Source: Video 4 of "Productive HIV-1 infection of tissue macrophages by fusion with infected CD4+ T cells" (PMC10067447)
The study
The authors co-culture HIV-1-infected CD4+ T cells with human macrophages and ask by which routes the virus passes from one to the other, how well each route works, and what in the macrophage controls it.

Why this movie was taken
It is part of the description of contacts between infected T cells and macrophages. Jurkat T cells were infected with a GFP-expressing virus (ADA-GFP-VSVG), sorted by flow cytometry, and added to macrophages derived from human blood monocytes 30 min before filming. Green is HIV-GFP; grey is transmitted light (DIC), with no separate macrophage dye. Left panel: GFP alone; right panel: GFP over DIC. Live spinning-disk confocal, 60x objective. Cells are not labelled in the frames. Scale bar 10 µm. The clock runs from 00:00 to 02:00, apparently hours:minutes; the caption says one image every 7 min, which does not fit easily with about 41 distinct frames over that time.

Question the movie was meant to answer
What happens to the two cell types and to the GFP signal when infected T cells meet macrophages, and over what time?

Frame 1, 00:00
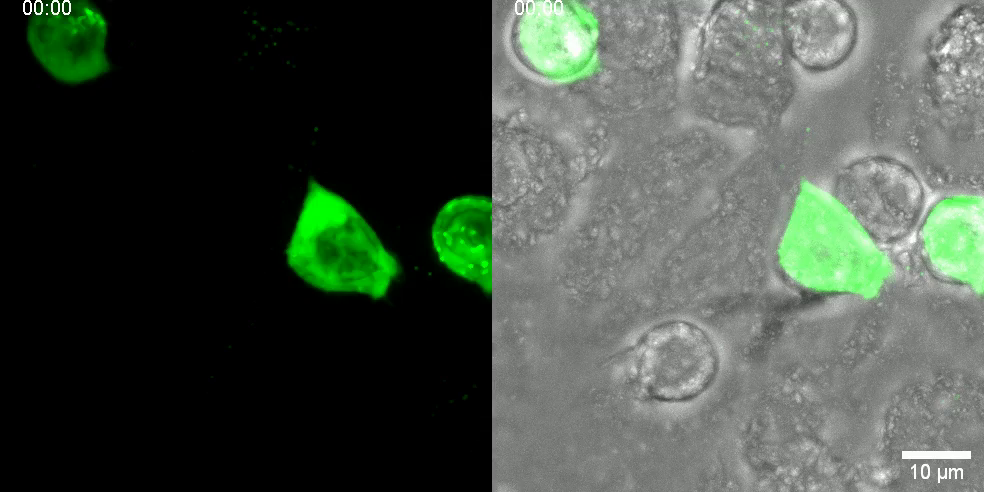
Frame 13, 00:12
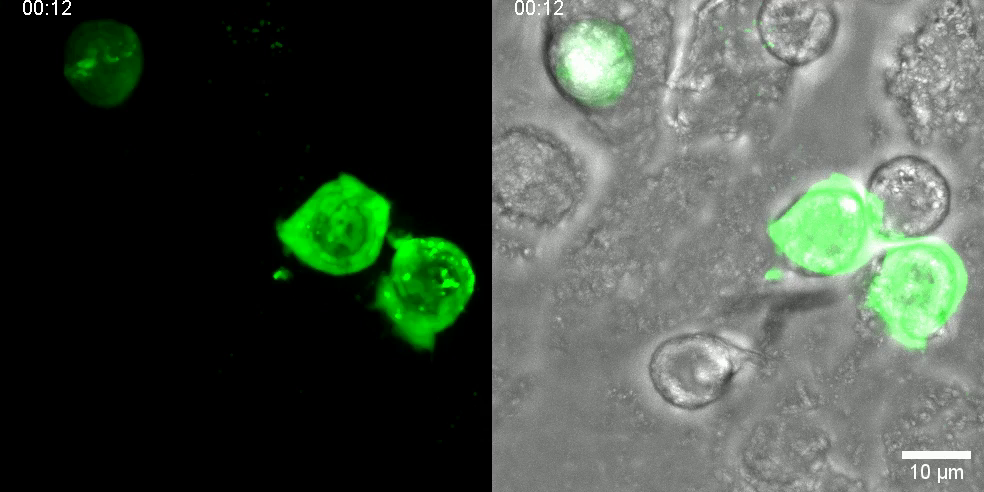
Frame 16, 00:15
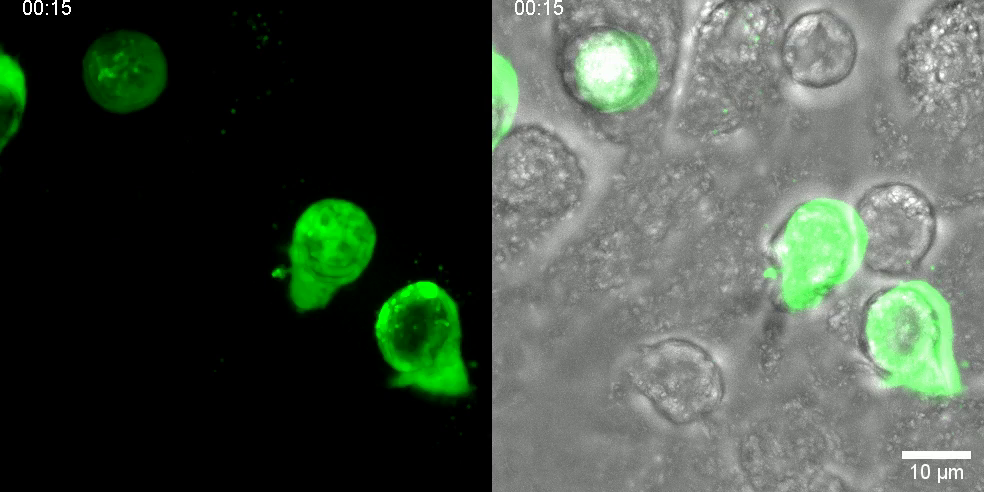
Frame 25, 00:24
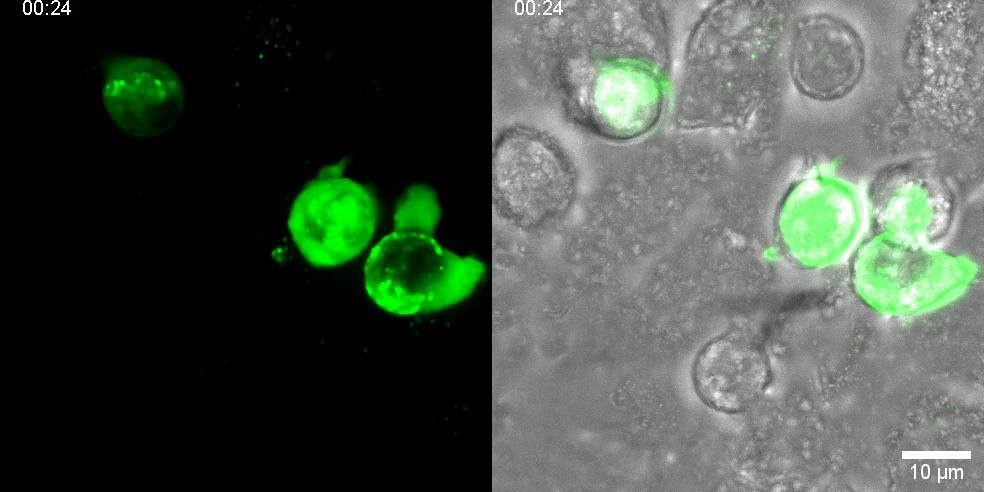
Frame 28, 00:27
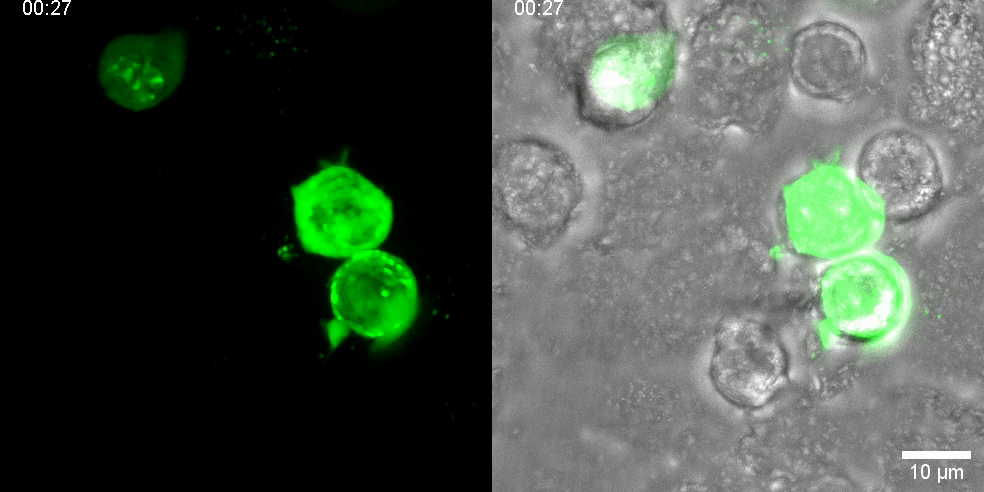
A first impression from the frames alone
The donor stays within less than its own diameter for 54 min before fusing. The notes stress brief sideways probing, but across the sheets the donor's body centre stays within roughly 7 µm while it reverses its protrusions almost every 3 min. The residual body at 00:57 lies only a few µm from that place. The punctate cell and the dimmer cell travel much farther in the same period. A long-lived anchor underneath, such as an adhesion or a docked contact with the recipient, could have matured unseen while the visible contacts came and went. Against a simple dwell-time rule, the punctate cell later lingers on the same recipient for about an hour without fusing.

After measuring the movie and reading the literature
Fusing T cell sat in one place beforehand
In the one fusion filmed, the infected T cell that merged with a macrophage had sat over it for all 54 recorded minutes beforehand, shuffling by only a few micrometres, but whether something anchored it there was not tested and one unlabelled, non-fusing cell stayed nearly as still.

What cannot be tested comes first: nothing here labels Env, CD4, adhesion proteins or the basal membrane, and only one fusion is filmed. Whether an anchor held the donor is therefore unknown.

The T cell that later empties into the macrophage does stay put. In 19 of 19 distinct images before fusion (00:00-00:54) its body stays within 7.3 µm raw, or 4.6 µm after a rough drift correction, and ends 2-4 µm from where it began while its protrusions change direction. Its footprint, projected back, lies over the later GFP-filled macrophage in 19 of 19 images. The remnant at 00:57 is about 4 µm from its last place. The observation is confirmed for this one cell.

Is it special? Evidence points both ways. For: neither GFP-positive non-fusing neighbour is as tight in any 19-image window (0 of 35); after correction no comparison window is (0 of 83, five cells); and the donor is tighter than a random walk of its own steps (P 0.002 corrected, 0.075 raw). Against: one GFP-negative cell, N2, lying against the recipient's lower arm, is as tight in 15 of 23 raw windows, and 0 of 23 corrected; another, N3, is also tighter than random (P 0.009 corrected, 0.057 raw). Neither shows visible fusion. The punctate infected cell stayed on the same recipient for the remaining hour intact. In Video 5 one non-fusing cell was looser than the donor in 7 of 7 windows. The first reader's refutation condition is thus only partly met.

Ordinary dwelling remains the simplest account: bulk Env-driven fusion with SupT1 targets has a lag of about 30 min and a half-time of 63 min (PMC1693918), the same range as this wait. That is an inference from another cell pair.

A by-product concerns timing. The paper says fusogenic contact typically lasted less than 20 min, citing this movie. Fig. 4A is this event, flipped, starting two images before fusion; the donor was over the recipient in the 17 earlier images too. The figure spaces images 7 min apart, the clock 3 min. The stay is at least 54 or about 126 min. 'Typically', and a narrower sense of contact, leave room, so this qualifies one example and contradicts nothing general. Dwell from first overlap in the authors' more than ten fusions, with uninfected cells on the same macrophages, would decide it.

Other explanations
1. A maturing basal anchor or docked Env/CD4/integrin contact (about 25%). For: tightest cell of six after correction, tighter than random; the paper finds CD18 and F-actin enriched at infected-cell contacts. Against: no membrane or Env signal here; N3 is also tighter than random and N2 nearly as still, both GFP-negative; n = 1 fusion.
2. Mechanical trapping (about 10%). For: N1 abuts the donor until about frame 40. Against: the donor stays after N1 moves off.
3. Measurement artefact, drift or hand placement making the donor look special (about 5%). For: the ranking against N2 changes between raw and corrected values. Against: the confinement itself is present in both.

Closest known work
Nearest: PMC10067447 (opened, source): same event, contact given as <20 min, CD18/actin enrichment; left as new is only the measured 19-image stay of one donor. PMC1693918 (opened, passages): bulk Env fusion, lag about 30 min, half-time 63 min; same range of waiting time, but HeLa-SupT1 dye transfer without single-cell tracks. PMC4271767 (opened, passages): macrophages imaged live over 2 h engulfing infected T cells, Env-receptor independent; engulfment, not fusion. PMC6867896 (opened, passages): infected T cell-myeloid fusion; time-lapse terms found nothing. PMC4690882 (opened, passages): T-cell syncytia in lymph node make contacts of no more than 2 min without fusing. PMC12064042 (opened, passages): same fusion route, no contact timing found.

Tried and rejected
Whole-frame phase correlation jumped >100 px and was dropped for patch matching. My first reading, that unlabelled cells are as still as the donor, was narrowed: true for N2 in 15 of 23 raw windows, 0 of 23 corrected. Fig. S6A spacing of 18, 28 and 42 images left unresolved. Raw Video 5 tracks mix stage and macrophage motion, so only puncta-relative values are used.

